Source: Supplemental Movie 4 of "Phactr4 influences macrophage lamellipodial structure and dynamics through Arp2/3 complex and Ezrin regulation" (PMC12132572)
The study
Phactr4 binds protein phosphatase 1 and monomeric actin. The authors deplete it in mouse macrophages, or express a GFP-tagged version, and study protrusion and retraction of the cell edge, migration and phagocytosis.

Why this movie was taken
It follows tagged Phactr4 over time in living cells. Two panels side by side show wild-type fibroblasts, probably the authors' mouse dermal line JR20 (not stated for this movie). Left: cells expressing GFP alone, the control. Right: cells expressing GFP-Phactr4. Green is GFP fluorescence in both: untagged GFP on the left, the tagged protein on the right. No drug treatment is mentioned. Scale bar 10 µm. No clock is printed; the paper's edge-tracking films were taken every 3 s for 5 min with a 100x objective, which fits the 101 frames, but this is not stated for this movie.

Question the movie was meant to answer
How is GFP-Phactr4 distributed in the cell over time compared with GFP alone, and how do distribution and cell-edge movement relate, if at all?

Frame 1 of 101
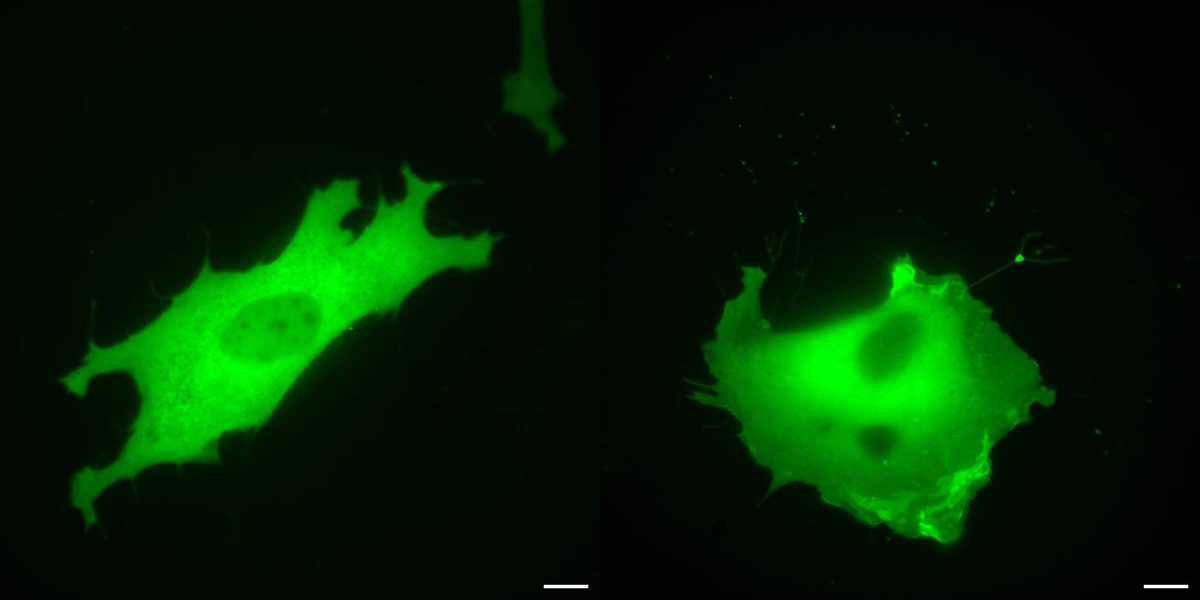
These fibroblasts move by polymerising actin beneath the membrane at protruding edges, while adhesion turnover and myosin contraction pull other edges back. Phactr4 could link these processes. In other work its RPEL motifs bind monomeric actin, which competes with PP1 for the C-terminus, so PP1 can join when free monomer falls; the Phactr4-PP1 complex is then associated with cofilin dephosphorylation, which activates filament turnover [PMC7599070]. Its N-terminus also targets it to the plasma membrane [PMC4236165]. The movie asks whether GFP-Phactr4 takes up a position that free GFP does not, and whether that position follows edge movement.

At the start, the control cell is elongated, with several arms separated by concave edges. GFP fills its cytoplasm and enters the nucleus, sparing the nucleoli, with no enrichment at the rim, as expected of a small inert protein. The GFP-Phactr4 cell is broadly spread. The fusion is largely kept out of the nucleus and concentrates in folded ruffles along one margin and in a smaller patch near the nucleus, well above the thin lamella beside them. A second dark area is probably a vacuole. Labelled fibres and fragments lie outside the smooth concave edge, suggesting that the cell withdrew from there earlier.

Folded membrane and the thick cell centre also brighten widefield signal, and the control has no comparable ruffles, so edge enrichment is likely but not yet proven. One frame cannot show which edges are advancing.

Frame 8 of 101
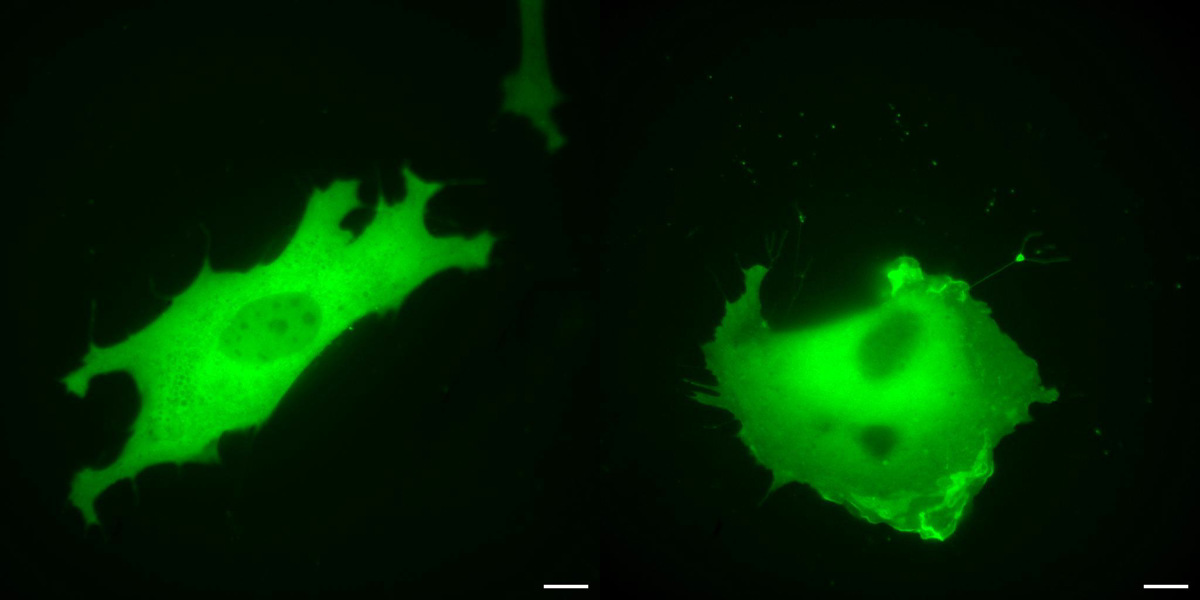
The GFP-Phactr4 cell is remodelling its edge through ruffling rather than broad advance, and the fusion stays concentrated in the folds as they change. Along the strongly ruffled margin, the loose mesh of labelled folds rearranges into thicker crests nearer the rim, while the corner itself draws in slightly, so high signal here is not simply a mark of net protrusion. The patch beside the nucleus is a second ruffling site at the cell edge: its pointed tip rounds into a broader lobe, and the adjoining fold sharpens.

Actin assembly probably lifts these membrane folds while contraction and rearward flow pull them back. GFP-Phactr4 could be carried by binding actin monomers or other partners at the edge, or the folds could simply contain more cytoplasm per unit area. The smooth concave edge stays dim and nearly still. The control cell barely changes shape and its GFP remains diffuse, but without comparable ruffles it cannot rule out the thickness explanation.

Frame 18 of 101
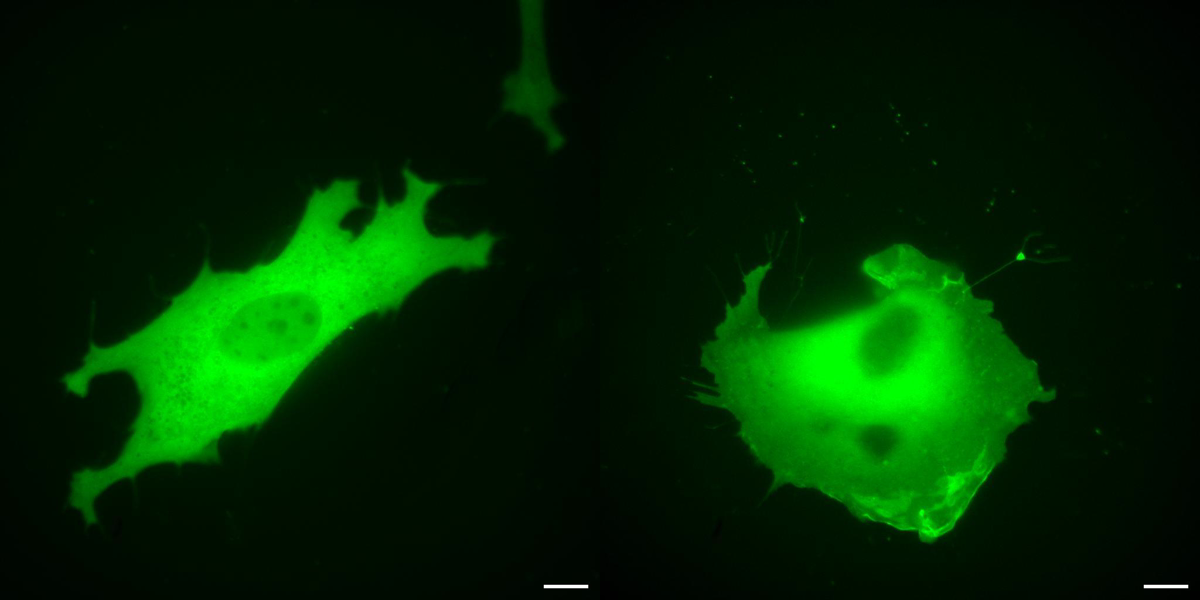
The GFP-Phactr4 cell now makes two thin local protrusions. Beside the nucleus, the compact ruffle opens into a fan-shaped sheet, which spreads fastest early in the interval, reaching about 5 µm sideways past the end of the concave edge and 2-3 µm outward, then slows. Branched actin assembly probably drives it, perhaps helped by unfolding of stored membrane.

As the sheet opens, the former ruffle loses about a third of its signal, while signal remains along the rim, side tip and basal folds. Much of the earlier brightness therefore probably came from stacked, thick membrane. The persistent rim could reflect GFP-Phactr4 held where actin or membrane recruits it, or simply an upturned edge. Here, advance accompanies a fall in overall local signal.

The far ruffled corner shows the same contrast. On its flank toward the sheet, a second thin sheet advances about 3 µm beyond the old crest and stays as dim as lamella. The corner itself draws back about 1 µm, yet its folds stay bright as they thin from thick crests into fine lines. The control cell stays essentially still and its GFP diffuse, so it offers no matching protrusion for comparison.

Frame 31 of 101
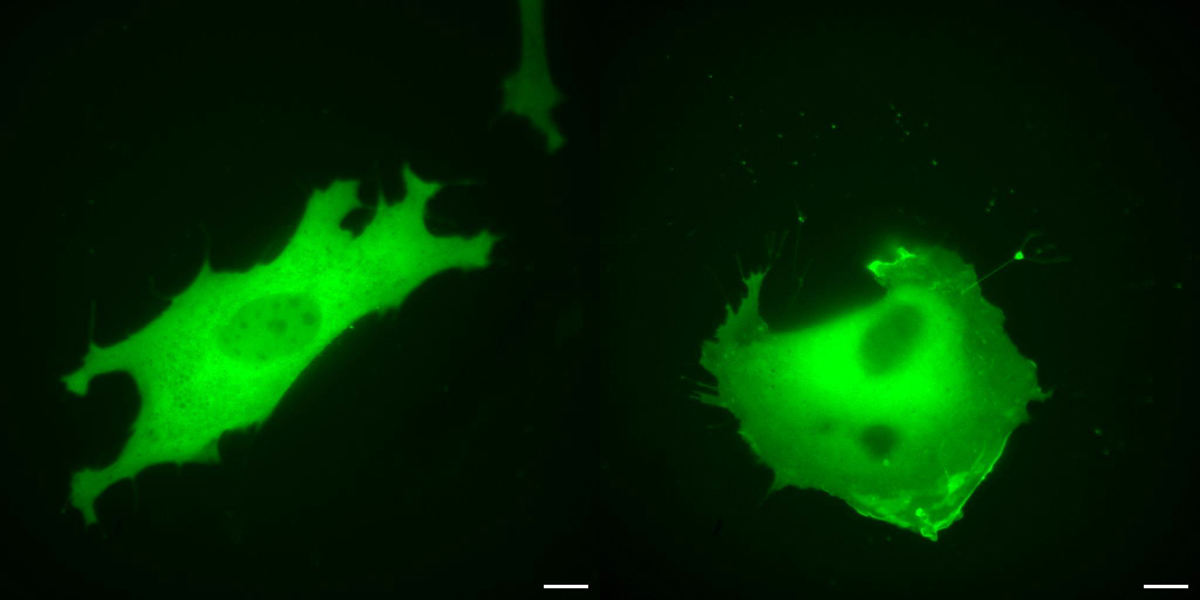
The GFP-Phactr4 cell splits the behaviour of its new sheet: one side keeps advancing while the other folds back. Away from the concave edge, the sheet spreads about 4 µm by mid-interval, fills the notch beside the neighbouring flank and then slows. This newly covered area stays as dim as ordinary lamella, and the bright basal folds fade as it flattens. The opposite tip draws back 1-2 µm and crumples into an increasingly bright ruffle, probably because poorly attached membrane lifts and is carried rearward.

The small sheet beside the far corner reverses too. It stops near the start of the interval, and its dim edge then roughly doubles in brightness and becomes a fine, continuous line while drawing back less than 1 µm. Folding at the switch to withdrawal is the likely cause. The corner next to it draws back about another micrometre.

The strongest local signal therefore marks folding and withdrawal, not the advancing rim. Retraction alone does not suffice, though: the arm across the concave edge draws back 1-2 µm into a spiky outline, consistent with withdrawal between remaining attachments, yet stays dim. GFP-Phactr4 may join ruffle actin or membrane, but stacked membrane still explains the pattern. The control cell remains still and diffusely labelled, so it cannot separate these explanations.

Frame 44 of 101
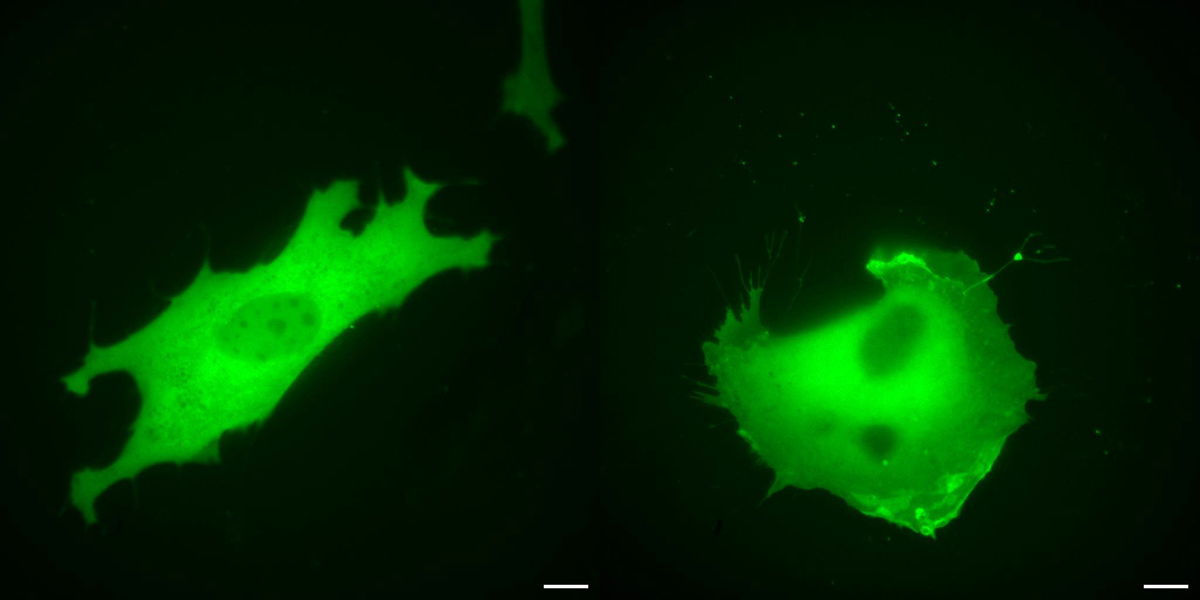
The GFP-Phactr4 cell lifts and folds back part of its sheet beside the nucleus while the rest keeps spreading along the long fibre. The rim first turns hazy while the rest of the cell stays sharp, so it has probably risen off the substrate. By late in the interval, a bright ridge runs from the crumpled tip across the sheet, with a flat, dim sheet ahead of it. Farther along, this dim sheet and the adjoining flank advance about 3 µm along the fibre toward its bead, perhaps using it as a track. The stretch of fibre they reach thickens into a bright spike late in the interval. Actin assembly probably renews the edge while rearward flow gathers poorly attached membrane.

The strongest fusion signal in the sheet thus sits in the ridge, behind the outer edge, tying it more closely to ruffling than to advance. Thickness still explains this as well as recruitment.

The arm across the concave edge withdraws about 3 µm, leaving fine retraction fibres, yet stays dim. At the far corner, the flank's continuous line breaks into shorter folds. The control cell remains still and diffusely labelled.

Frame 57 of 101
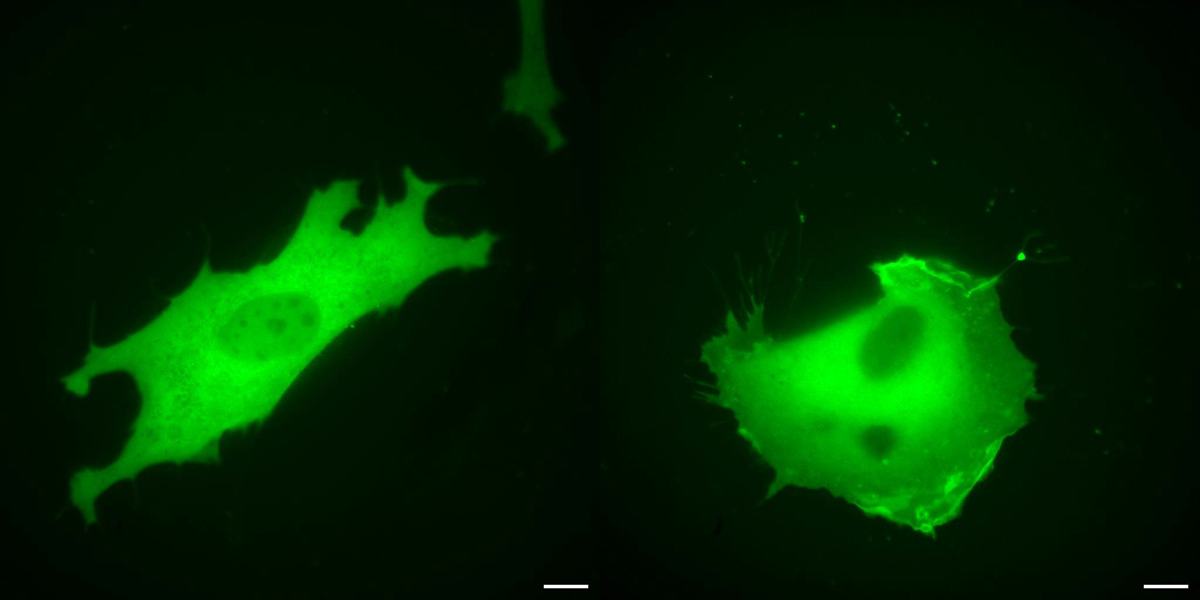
The GFP-Phactr4 cell now folds back the flat part of the sheet beside its nucleus. The existing ridge first lengthens toward the base of the long fibre at the sheet's side, while the dim layer ahead turns hazy and shrinks, probably because it is lifting off the substrate. Late in the interval its rim sharpens into a second bright ridge just outside the first, and this part of the outline has drawn back about 3-4 µm. Weak adhesion with continuing rearward flow would explain successive ruffles.

The timing matters: this region stayed dim when spread flat and became bright only as it folded and withdrew. That strengthens the link to ruffling, although upright or doubled membrane could brighten as much as recruitment would. At the fibre, however, the margin does not withdraw. It holds its forward position as its spike broadens into a bright wedge, while the flank just beyond stays flat and dim. The fibre probably anchors the edge here as membrane gathers against it.

The arm across the concave edge withdraws about 4 µm more into short spikes, again without a bright rim, so retraction without ruffling is not enough. At the far corner, the flank's broken folds rejoin into a line. The control cell remains essentially still and diffusely labelled.

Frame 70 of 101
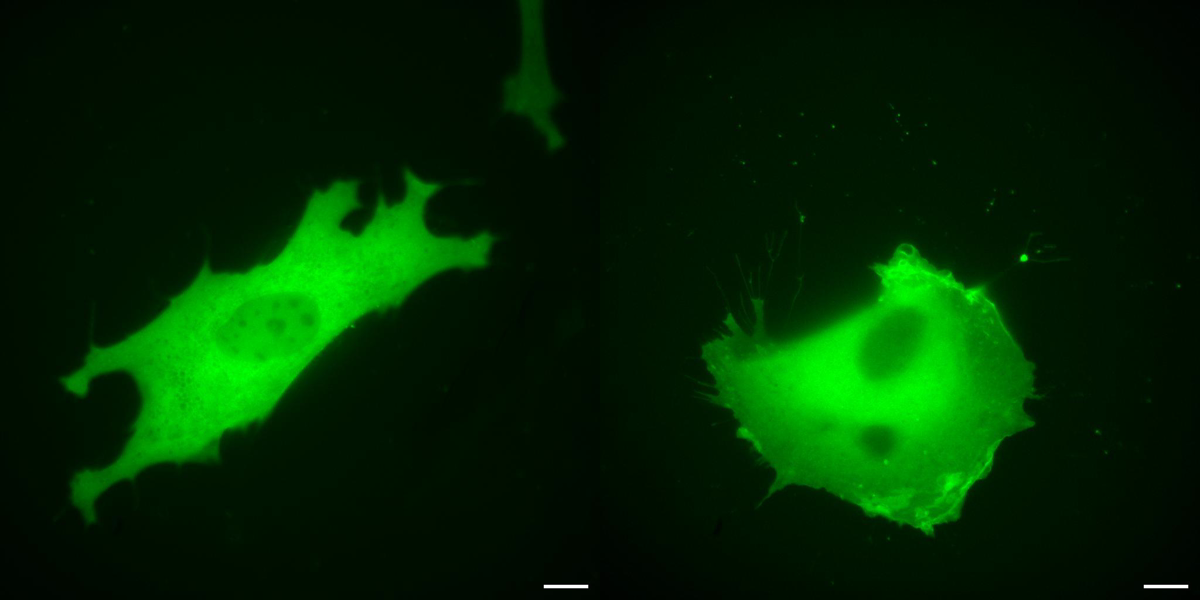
The GFP-Phactr4 cell extends its folded edge beside the nucleus in one place while the adjoining flank retracts. From the compacting ridges, a small rounded lobe grows 2-3 µm outward, mostly in the first half of the interval, and ends as a bright loop around a dimmer centre. A curled sheet or circular ruffle fits this better than a cytoplasm-filled bleb, though shape alone cannot decide.

Past the base of the long fibre, the previously dim flank draws back about 3 µm and gains a thin bright line along its edge. The fibre itself becomes hard to see, so its attachment may have thinned or released. Ruffling probably spreads sideways here as adhesion weakens and contraction or rearward flow pulls the edge in.

GFP-Phactr4 thus marks curled margins whether they advance or retract, which still fits recruitment or membrane thickness. Across the concave edge, the arm thins further into dim spikes. At the far corner, small ring-shaped folds disappear and crests rearrange. The control cell remains still and its GFP diffuse.

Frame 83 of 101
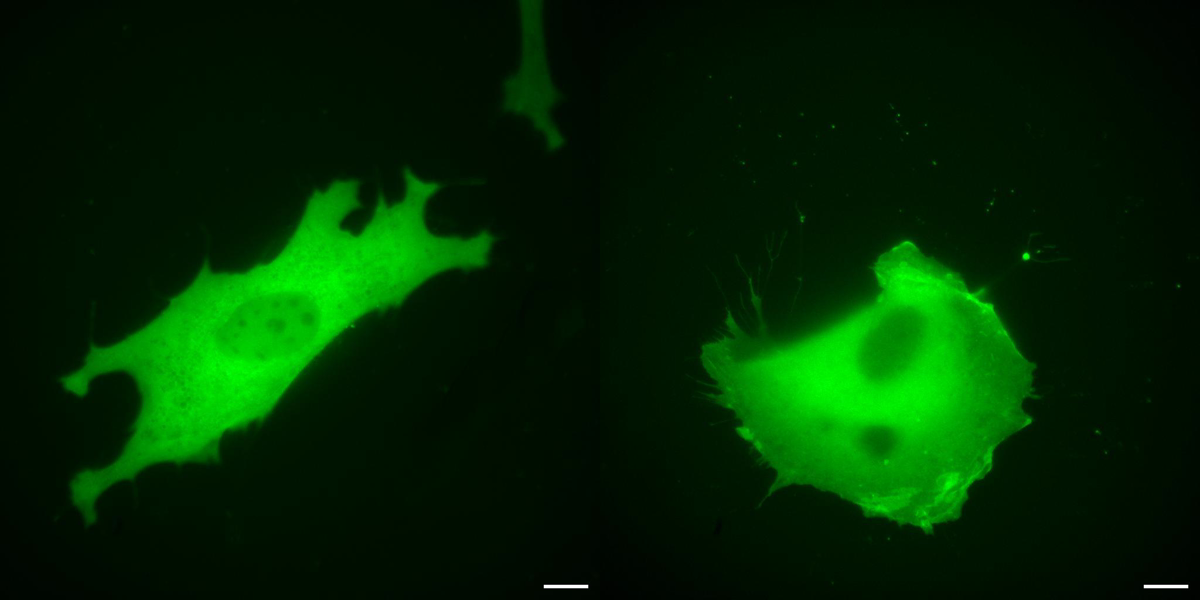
The GFP-Phactr4 cell turns the folded lobe beside its nucleus back into a sheet. The lobe first widens around its loop, which shrinks to a small ring and then disappears late in the interval. This leaves a broader sheet with a bright tip, advanced by only about 1 µm. Actin assembly probably spreads the margin as the curled membrane flattens or closes. Loss of the loop while the lobe persists favours the earlier reading of a curled sheet or circular ruffle over a bleb.

The sheet is dimmer than its basal folds but still brighter than flat lamella, so this is only a weaker repeat of the first spreading; it may remain thicker or retain recruited fusion. Signal also stays strong along the neighbouring flank's thin edge line.

The outer part of the long fibre is now almost invisible, and its bead has moved roughly 0.5 µm farther from the cell, which fits slackening or partial release. Across the concave edge, the withdrawing arm's thickest spike thins into a fibre, still without a bright rim. Far-corner ruffles rearrange with little net movement. The control cell remains still and its GFP diffuse.

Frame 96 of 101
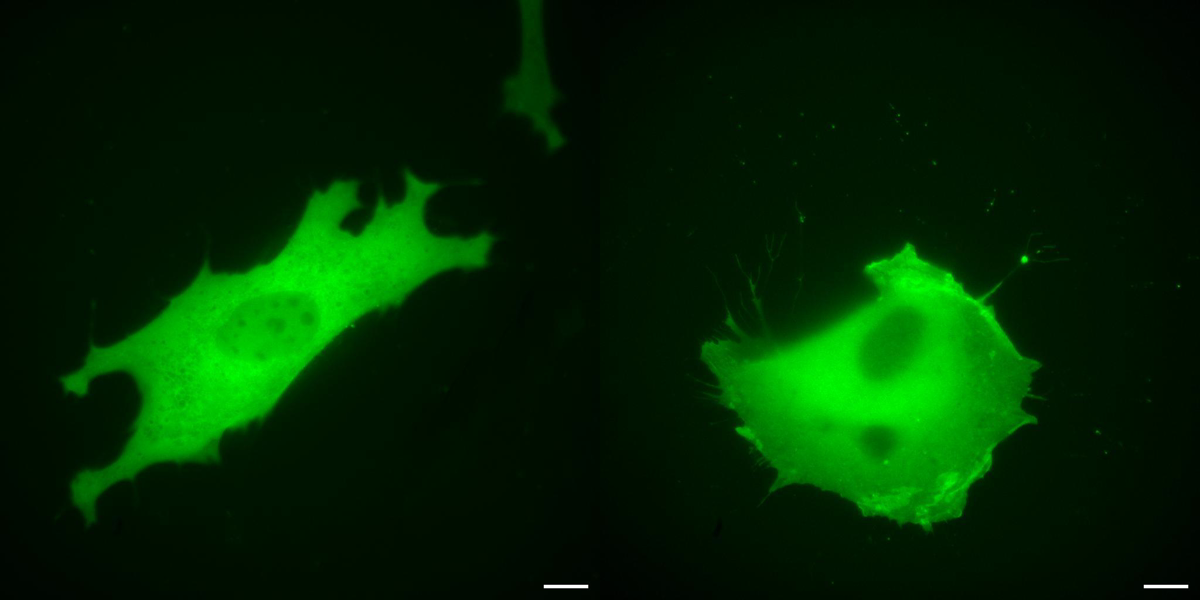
The GFP-Phactr4 cell spreads its sheet sideways beside the nucleus and sends a tapered process out along the long fibre. The sheet's free side widens about 2 µm past the end of the concave edge. Its rounded front sharpens into a point because the margin between the tips draws back 1-2 µm while the front tip holds its place, probably at an attachment. Both tips and the basal folds stay bright. The newly spread side is dimmer than the folds but brighter than flat lamella, so local advance can carry raised signal, though thickness remains possible.

Beyond the sheet, the flank straightens slightly inward and keeps its thin labelled line, while the corner at its far end becomes more pointed. From its base, the labelled process lengthens about 4 µm along the fibre's near half; the outer half returns only as a faint thread to the bead. The fibre, or a track along it, therefore persists. The bead moves about 0.5 µm back toward the cell, so renewed tension is possible, but the process could equally be cytoplasm or actin growing outward along the fibre.

Far-corner ruffles rearrange without net advance, and the withdrawn arm's spikes stay dim. The control cell remains still and diffuse.

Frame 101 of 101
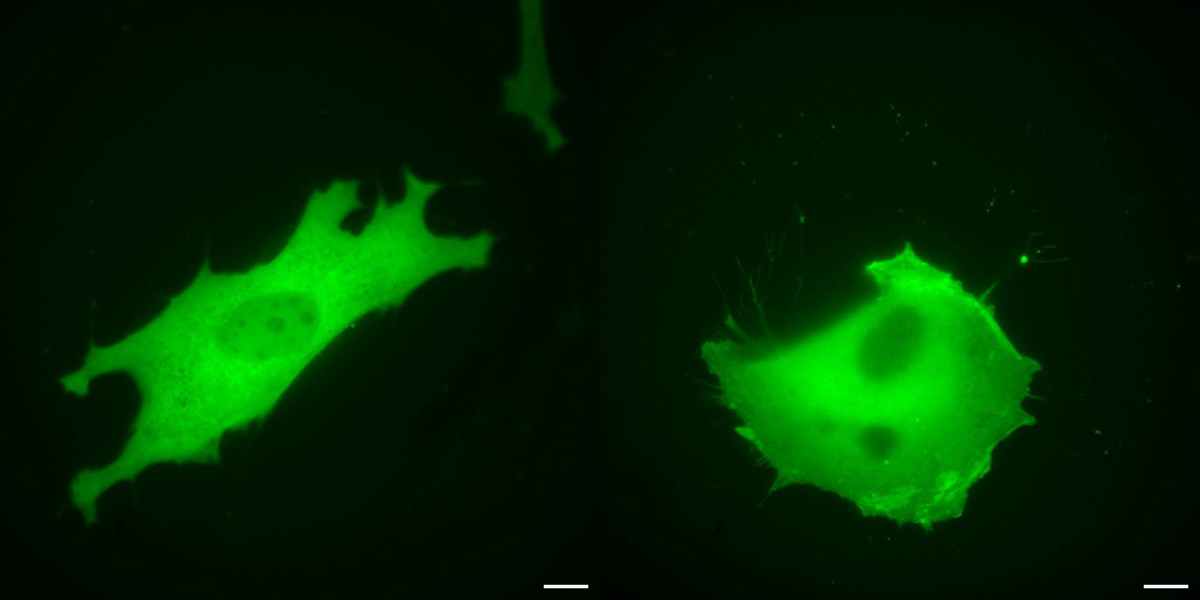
The GFP-Phactr4 cell mostly holds its shape over this short last interval. Its sheet beside the nucleus keeps both pointed tips and bright basal folds, while the adjoining flank stays taut and its thin labelled line becomes slightly more continuous toward the far corner. Contraction probably balances attachment here, with a little membrane still curling along the edge. The tapered process on the long fibre shortens by about 1 µm, and the thread beyond it is barely traceable, so its outward growth has not continued. Far-corner ruffles shift only slightly, and the control cell remains still and diffuse.

Across the movie, GFP-Phactr4 differs from GFP in being largely kept out of the nucleus and in repeatedly marking ruffles and curled margins, whether these advance or withdraw. The first flat spreading sheets and the unruffled retracting arm stay dim; the last sheet is intermediate. The ruffled far corner instead withdraws by 4-5 µm overall while remaining bright. This fits association with ruffle actin or membrane, but the quiet control and lack of a membrane or volume marker leave thickness unresolved, and the movie cannot show whether Phactr4 drives these edge movements.

